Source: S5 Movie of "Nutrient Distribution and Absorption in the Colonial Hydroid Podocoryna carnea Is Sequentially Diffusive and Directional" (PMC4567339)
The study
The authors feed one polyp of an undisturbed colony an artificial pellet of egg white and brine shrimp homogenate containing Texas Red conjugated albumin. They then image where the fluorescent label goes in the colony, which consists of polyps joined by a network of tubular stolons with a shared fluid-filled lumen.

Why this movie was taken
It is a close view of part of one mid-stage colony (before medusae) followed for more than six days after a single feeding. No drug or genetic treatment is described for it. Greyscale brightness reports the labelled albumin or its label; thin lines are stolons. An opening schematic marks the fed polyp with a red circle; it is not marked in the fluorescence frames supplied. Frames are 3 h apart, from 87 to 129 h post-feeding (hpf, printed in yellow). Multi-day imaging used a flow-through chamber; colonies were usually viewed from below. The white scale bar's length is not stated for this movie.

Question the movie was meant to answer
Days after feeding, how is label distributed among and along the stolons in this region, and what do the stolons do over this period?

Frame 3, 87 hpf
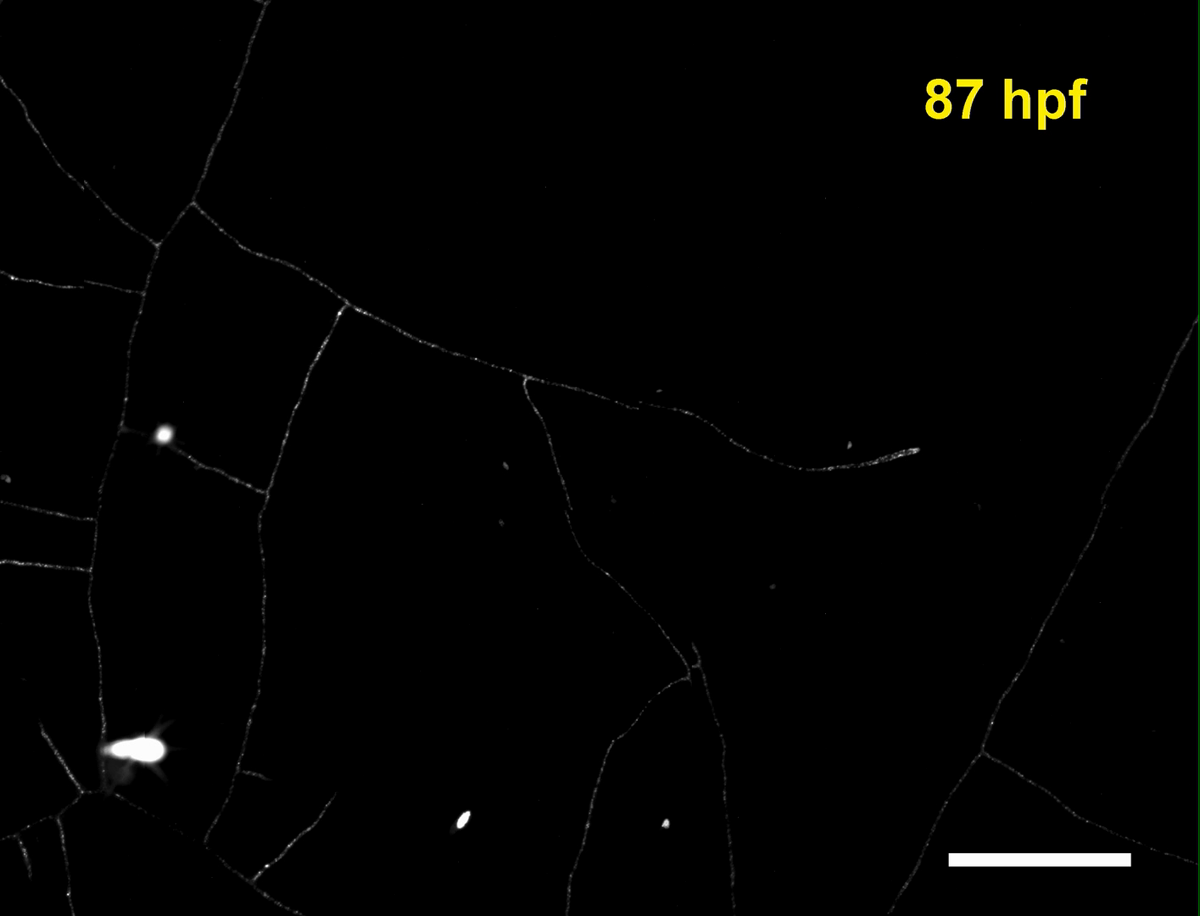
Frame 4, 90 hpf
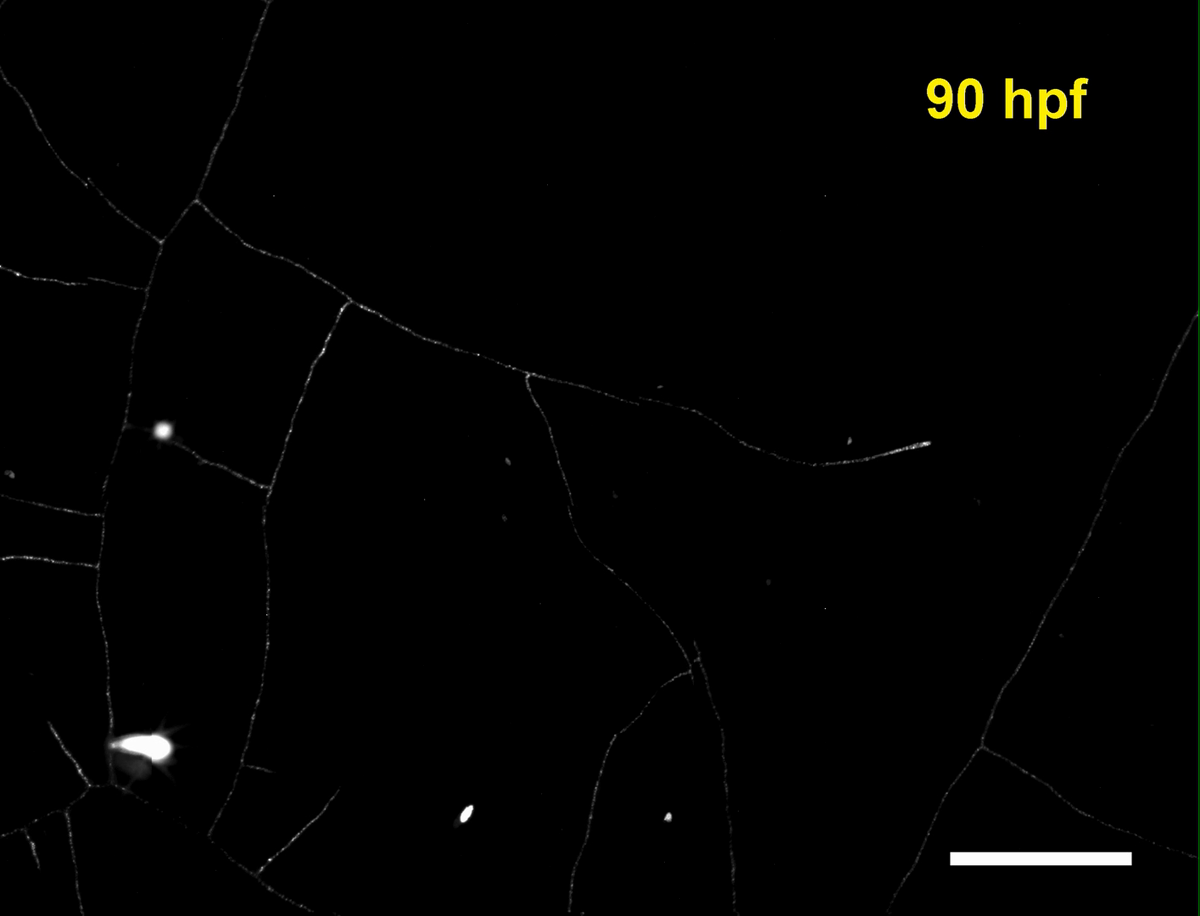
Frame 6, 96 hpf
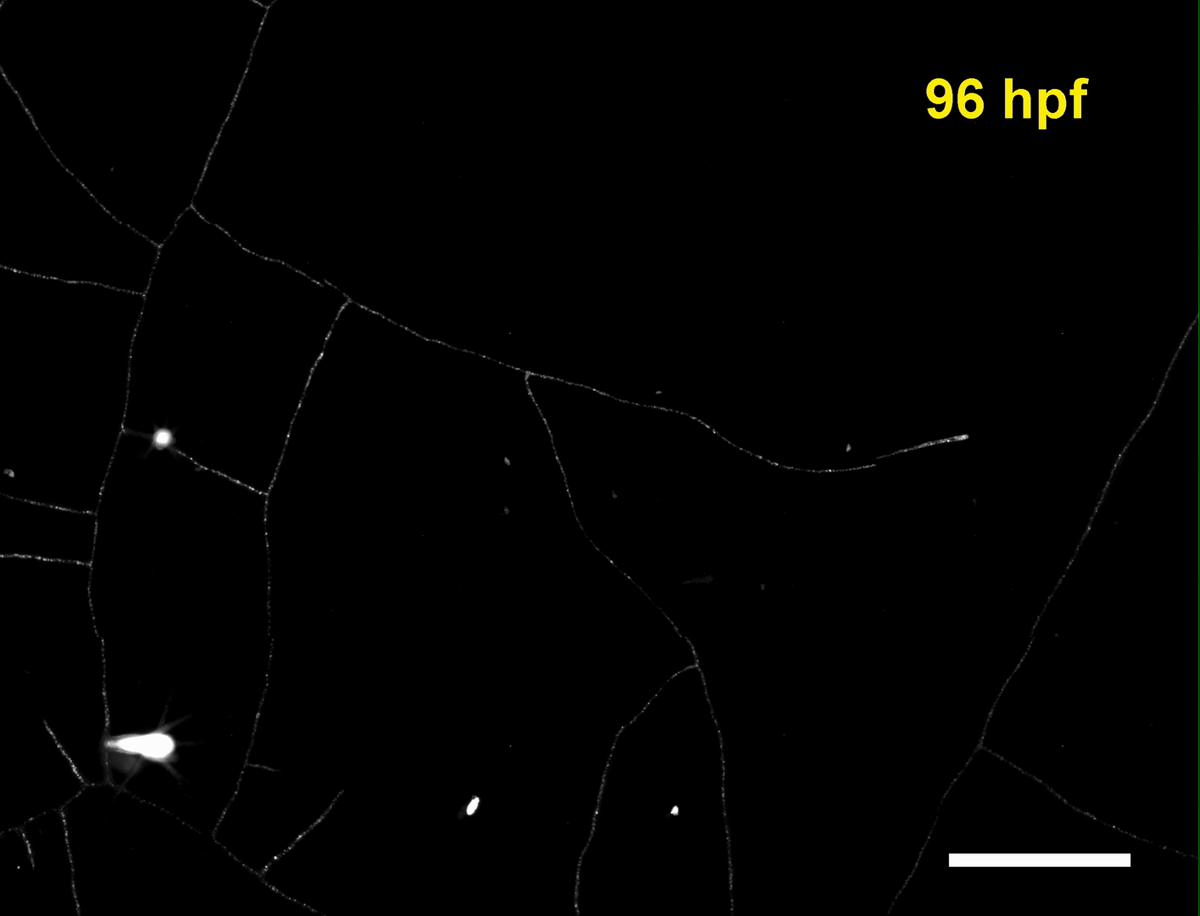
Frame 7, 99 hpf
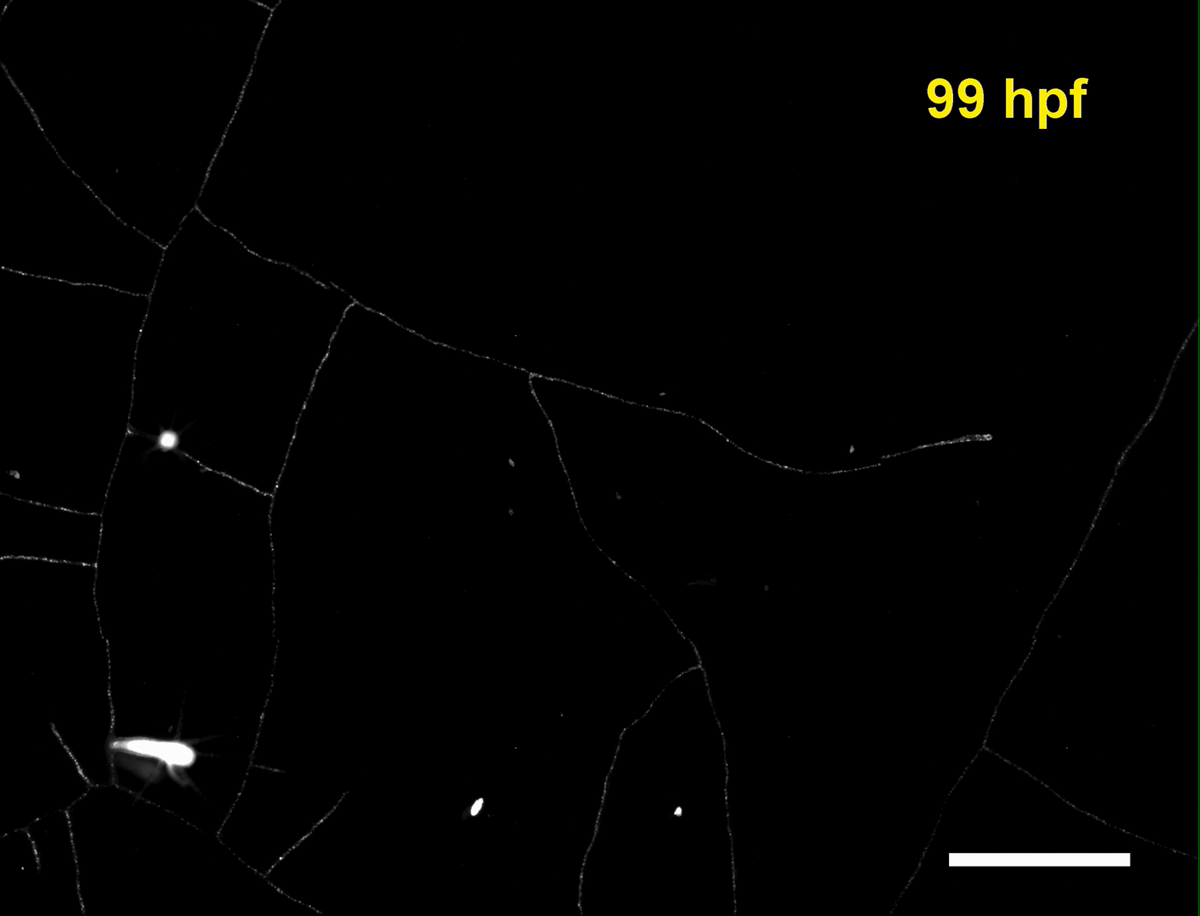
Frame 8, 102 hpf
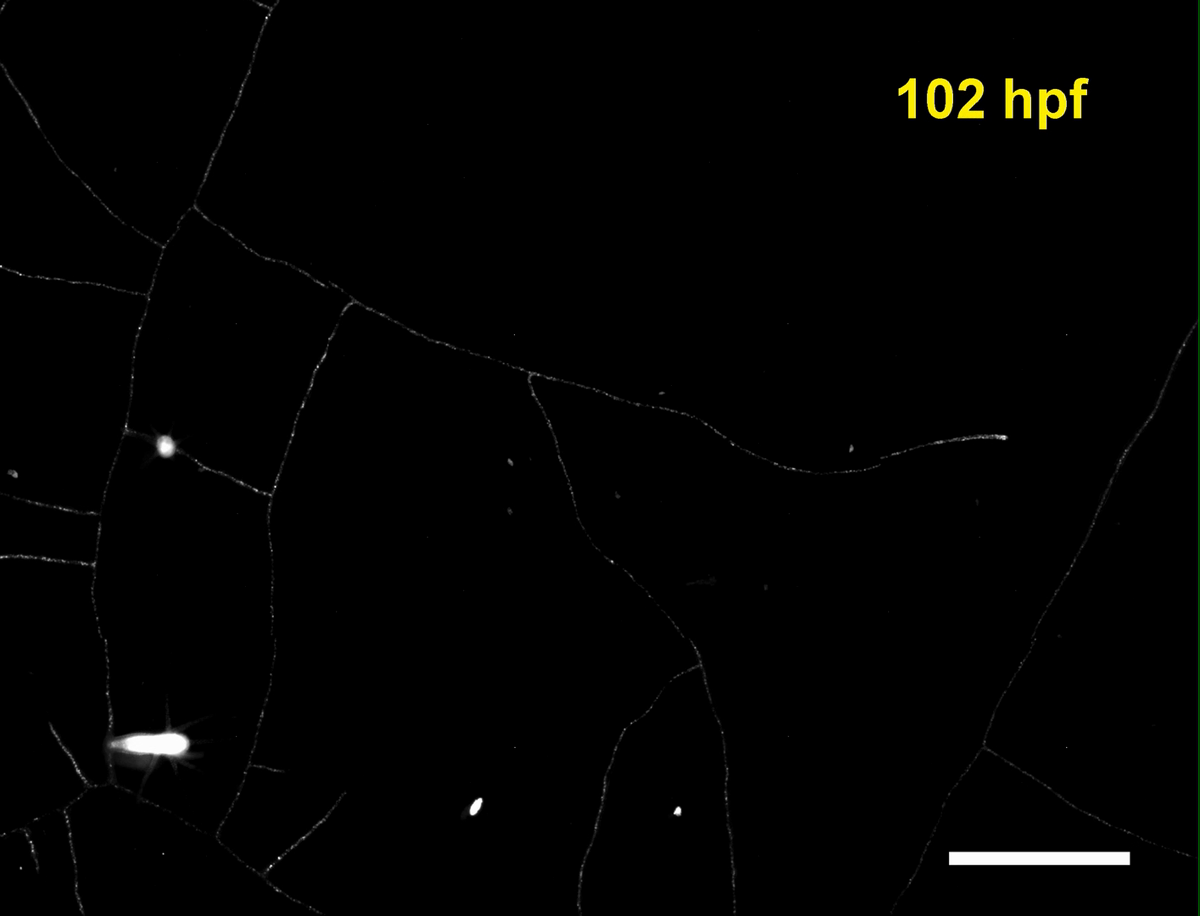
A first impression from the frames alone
Tissue built more than 87 h after the meal carries label, and the labelled zone travels with the tip. Seen: the stretch between the 87 hpf tip and the neighbouring stolon was empty at 87 hpf and is labelled stolon by 123 hpf. The strongest label usually sits at the advancing end. From 99 to 120 hpf, total label near the end stays nearly constant while the tip moves about 0.6 scale bar. Inference: label is still being moved into new tissue days after one feeding, either inside forward-moving lining cells or by continuing uptake from the lumen at the tip. A near-constant total that leaves puncta behind suggests a travelling cell population with partial shedding, or uptake that balances loss. Brightness alone cannot separate these, and label density may partly reflect how tightly cells are packed.

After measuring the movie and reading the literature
Labelled specks drift forward in one growing runner
In one growing runner of one hydroid colony, fluorescent specks from a meal days earlier drift forward with the tip while specks in neighbouring runners mostly stay put, so some and perhaps most of the glow in the new tube was carried there rather than freshly absorbed, though the movie cannot show what carries it.

What cannot be tested comes first. There is no cell marker, unfed colony or second dye, and only one growing stolon is followed closely. In the one other new stolon I could test, in Hydractinia, specks did not clearly move (0 px in 1 h, 1 px in 3 h; its pixels are coarse and its tip had nearly stopped).

A Podocoryna colony spreads by runners with creeping tips. Here one tip crosses about 1 mm between 87 and 120 h after a meal, at roughly 30 um/h, forward in 11 of 11 steps. The ground it crosses becomes labelled stolon, and label in the last 60 pixels stays within about 12% in 12 of 12 frames. The first reader's observation therefore holds. The paper already reports the bright, growing tip and plots its nearly flat brightness in Fig 9C.

The paper says such tips continue to receive labelled albumin and that soft tips absorb it well. Two measurements suggest another contribution. Fixed pieces of new tube dim from a median of 394 to 72 within 18 h of the tip passing; thinning tissue could explain part of that. And the specks move: just behind the tip they shift 16 pixels per 3 h, as fast as the tip, falling to 8 at 200 pixels back. Further back in the shaft, 16 of 26 windows move tipward and none backward, against 17 and 15 of 172 in seven comparison stretches.

Some results weaken this. A mirror-image null passes the correlation cut-off in 18 of 42 windows, so only the direction bias and the averages carry weight. The drift continues at 3-6 pixels after the tip has met its neighbour. Shaft close to the tip also loses label, and brightness steps at 96 and 111 h blur any budget.

Seen: forward drift of labelled specks in this stolon. Inferred: that lining cells carry them, as Fig 18C places label in stolon gastroderm. Untested: how much of the tip's label is carried and how much is newly absorbed. I give conveyance as the main source 0.6. Uptake probably loaded the tips earlier, since 2 of 2 S4 tips were not bright-ended at 24 h but were at 48 h; this also argues against fixed autofluorescence.

Cell movement during hydroid stolon growth is long known; the source and PMC4659590 both say cells move along the mesoglea. What is left as new is the measured drift of food-labelled specks in one stolon: a new case of a known kind. Photoconverting lining cells behind a tip, and giving a late second dye, would decide.

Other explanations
1. Continuing uptake from the lumen at the tip, balanced by loss (the paper's reading). For: particulates circulate for days, 26 of 28 tips collapse to the smallest lumen class in Fig 17A (read off the plot), and reconnected stolons take up label (Fig 8). Against as sole cause: puncta translate forward. Main source after 87 h about 0.3; likely for first loading between 24 and 48 h, when both S4 tips become bright-ended.

2. Cell packing, or a thick tip thinning with age. Would explain the brightness profile and much of the dimming. Not testable here. It does not explain translation. Contributor, about 0.5.

3. Tip autofluorescence. Against: 2 of 2 growing S4 tips not bright-ended at 24 h but bright at 48 h; non-growing tip dim in Fig 9C. No unfed control. About 0.05.

4. Registration or seam artefact. Two debris registrations give the same direction (16/26 and 29/39) and seven comparison stretches show no bias (17 + against 15 -). About 0.03 for the whole effect, larger for exact shaft speeds.

5. Lumen particles drifting. Pattern persistence over 3 h argues against; not directly excluded. About 0.07.

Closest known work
Nearest opened: PMC4567339 (source). Same: bright, growing tip, near-constant tip luminance, statement that cells move along the mesoglea. Differs: tip label attributed to delivery and absorption; no puncta movement measured. Left as new: measured forward drift of labelled puncta in one growing stolon, with a speed gradient, and dimming of the tube behind.
PMC4659590 (passages opened): same species; tip epidermal cells move mainly distally over minutes and elongation 'requires movement of cells along the mesoglea'. Differs: epidermis, minutes, no food label.
PMC4892489 (passages opened): reference list names Hale 1964, Wyttenbach 1968/1974, Beloussov on hydroid cell movement; I saw only those titles, so earlier reports of the same drift cannot be ruled out.
PMC3743812 (passages opened): tip muscle and actin anatomy, no tracking.
PMC4421858 (abstract only): cell migration to a Hydractinia regeneration blastema; different setting.

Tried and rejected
Automatic tip detection failed at 108 and 114-120 h; replaced by a mean-signal criterion. The 45 of 51 count was replaced by a matched >2 px count with comparison stretches. A straight-line path on the right stolon was uninformative at early times (r 0.17-0.23); redone on a traced path. The r>0.45 cut-off is weak: mirror null passes 18 of 42. Wild shifts of -25, -21, -17 near the tip zone. 6 h correlation at 90-120 px behind the tip is weak. The claim that older shaft shows no loss was narrowed to 530-700 px. Puncta drift was sought in a new S3 stolon and not found clearly. The label budget cannot separate conveyance from uptake.

